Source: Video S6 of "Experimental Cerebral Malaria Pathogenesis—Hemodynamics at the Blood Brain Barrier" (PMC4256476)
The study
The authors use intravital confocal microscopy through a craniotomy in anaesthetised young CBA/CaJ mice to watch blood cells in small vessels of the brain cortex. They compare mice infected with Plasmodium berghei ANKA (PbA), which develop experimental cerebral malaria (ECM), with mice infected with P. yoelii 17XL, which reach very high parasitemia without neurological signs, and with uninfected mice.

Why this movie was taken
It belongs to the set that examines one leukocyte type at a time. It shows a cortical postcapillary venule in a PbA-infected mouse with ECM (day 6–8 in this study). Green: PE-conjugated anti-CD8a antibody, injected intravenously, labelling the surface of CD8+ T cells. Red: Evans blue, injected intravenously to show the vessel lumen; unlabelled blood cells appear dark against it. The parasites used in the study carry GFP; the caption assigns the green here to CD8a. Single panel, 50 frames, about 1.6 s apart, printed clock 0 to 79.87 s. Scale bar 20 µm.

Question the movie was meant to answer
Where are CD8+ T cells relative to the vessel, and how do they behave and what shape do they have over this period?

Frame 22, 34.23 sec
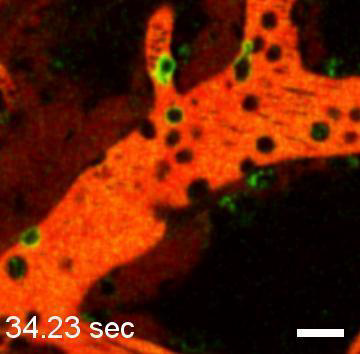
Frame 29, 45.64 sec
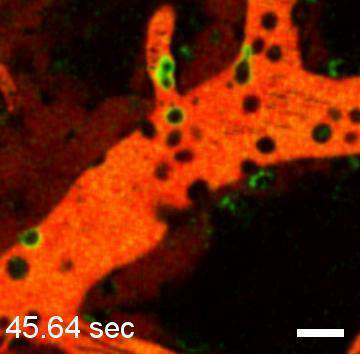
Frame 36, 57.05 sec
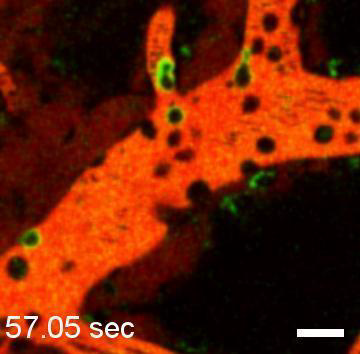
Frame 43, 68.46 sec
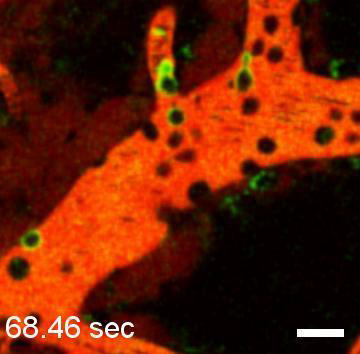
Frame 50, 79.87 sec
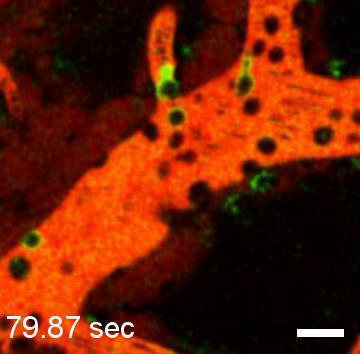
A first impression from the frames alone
Tiny unlabelled bodies stay fixed in a flowing venule, and the crawling T cell comes alongside one. Seen: two small dark spots, roughly 2-3 µm across and much smaller than leukocytes, keep their positions apart from tissue drift while red-cell streaks change every frame. They seem present in many earlier frames too. From about frame 34 the front of the stretched T cell lies beside one, and that body does not visibly move. The notes do not describe these bodies. Their size and stability fit adherent platelets or cell fragments. Platelet adhesion to activated endothelium and leukocytes is known in malaria, so a T cell meeting a wall-bound platelet in vivo would be worth documenting. They could instead be tips of endothelial folds, microvilli or caps of leukocytes mostly out of plane.

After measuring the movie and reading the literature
Two tiny unidentified bodies linger in malaria venule
Two unlabelled bodies about 3 µm across stay in a flowing brain venule of one mouse with cerebral malaria for 80 seconds, but one creeps steadily and the other shifts about half a micrometre as a T cell passes, and nothing in the movie shows whether they are platelets or parts of other cells.

The platelet reading cannot be tested here: there is no CD41 label, no z-stack and no resolved contact. One repeat test, in another cerebral malaria movie, came out negative though weak (0 of 3 other movies).

In cerebral malaria of mice, cortical venules become lined with arrested and crawling white cells, and platelets stick there too. The first reader saw two much smaller dark bodies in the dye-filled lumen, apparently fixed, one of them met by a crawling CD8+ T cell.

Both bodies are real: dark in 50 of 50 frames from the first, about 3 µm across against 6-7 µm for most neighbouring white cells. The one measured for green, beside the T cell, has none.

Neither stays fixed to the end. With vessel walls steady to 0.4 px, the body near the tributary mouth creeps about 3 µm, 2.6 µm per minute, while a synthetic static spot stays put. That lies within the authors' spread for crawling CD8+ cells, so the tip or cap of a crawling cell is the plainer reading. The body near the T cell is still to about frame 30, then shifts about 0.6 µm toward it. A mirrored-image control shows that overlap with the T cell biases the centroid by only 0.2 px or less, so the shift is probably real; its far-edge measurement proved noisy. A focus change or the body's own movement could cause it. The T cell comes to 5.6 µm centre to centre without slowing.

Evidence on identity points both ways. Small labelled platelets in the authors' movies reach this size and can exclude dye, but most labelled spots are larger and their darkness overlaps platelet-free lumen. Another body of similar darkness is clearly wider, which argues against a large cell out of focus, yet a thin optical section would make the cap of a 6 µm cell look like this, and nearby bodies change contrast during the movie.

The paper reports platelet clusters in these venules and draws them in its model. Its figures and table on CD8+ cells do not treat such bodies, and Figure S2 shows dark bodies of varied size without comment. The group's 2012 paper already reports single stationary platelets there. If one body is a platelet, its presence is known; a T cell pulling on it would be new, but rests on one unlabelled half-micrometre shift. Low interest.

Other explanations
1. Wall-bound platelet or small clump (S1 about 40%, S2 about 20%). For: platelets arrest in these venules in ECM; the smallest CD41 spots in S20 and S21 are 2.4-3.4 µm (10th-25th percentiles), and the red deficit at CD41 spots in S20 (median 0.23, 10th-90th 0.07-0.63) covers S1. Against: most CD41 spots are larger (medians 4.4 and 4.7 µm) and mostly in clusters; the deficit overlaps CD41-free lumen (median 0.13, 10th-90th 0.04-0.40); some CD41 spots show almost no deficit; S2 moves; no repeat in S8.
2. Noise, compression or flowing red cells: under 1%; 50 of 50 frames against the null.
3. Tissue drift in x-y: excluded for S2 and unlikely for S1. Drift in z is not excluded.
4. Endothelial fold or microvillus (about 10%): fits S1's early stability, not S2's 3 µm travel.
5. Fragment or infected red cell: no GFP seen at S1; a cell fragment cannot be excluded; low.
6. S1's late shift is only overlap with the T-cell image: now tested and unlikely for the centroid (bias 0.2 px or less against 1.4-1.6 px). A focus change or S1's own crawling remain and are simpler than pulling by the T cell.

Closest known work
Nearest: PMC3486917 (same group, 2012; opened by keyword). Individual platelets or small aggregates adhere to endothelium of capillaries or postcapillary venules in PbA mice and stay stationary for the whole recording, not in PyXL or uninfected mice; blood cells stopping in a capillary suggested that platelet deposits can be foci for leukocyte arrest. Same: tiny stationary bodies in ECM vessels. Differs: theirs are labelled platelets; ours are unlabelled, one creeps and one shifts late. PMC4256476 (source, opened): platelet clusters with P-selectin. PMC4102563 (opened by keyword): leukocyte behaviour in ECM; its platelet hits were only in the references. PMC5131904 (opened by keyword): no match for platelet or CD41. Left as new: only a CD8+ T cell passing close to such a body, seen once, identity unknown. Leukocyte-platelet scanning and platelet migration are recalled from memory; searches gave no primary paper that I opened.

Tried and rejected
Gaussian fits to S1 after frame 25 were contaminated by the T cell and replaced by a small-window centroid. The far-edge position is now given little weight because its control is noisy. A spot near (172,104) hit its fit bounds and was not used. A first cross-movie detector flagged vessel edges and missed S1; the interior-only version recovers S1 and S2 but drops (79,199) and may miss bodies in crowded S8. Open-lumen synthetic spots did not copy the T-cell overlap, so a mirrored control was added. Flow direction was not measured, so no claim that S2 moves upstream.

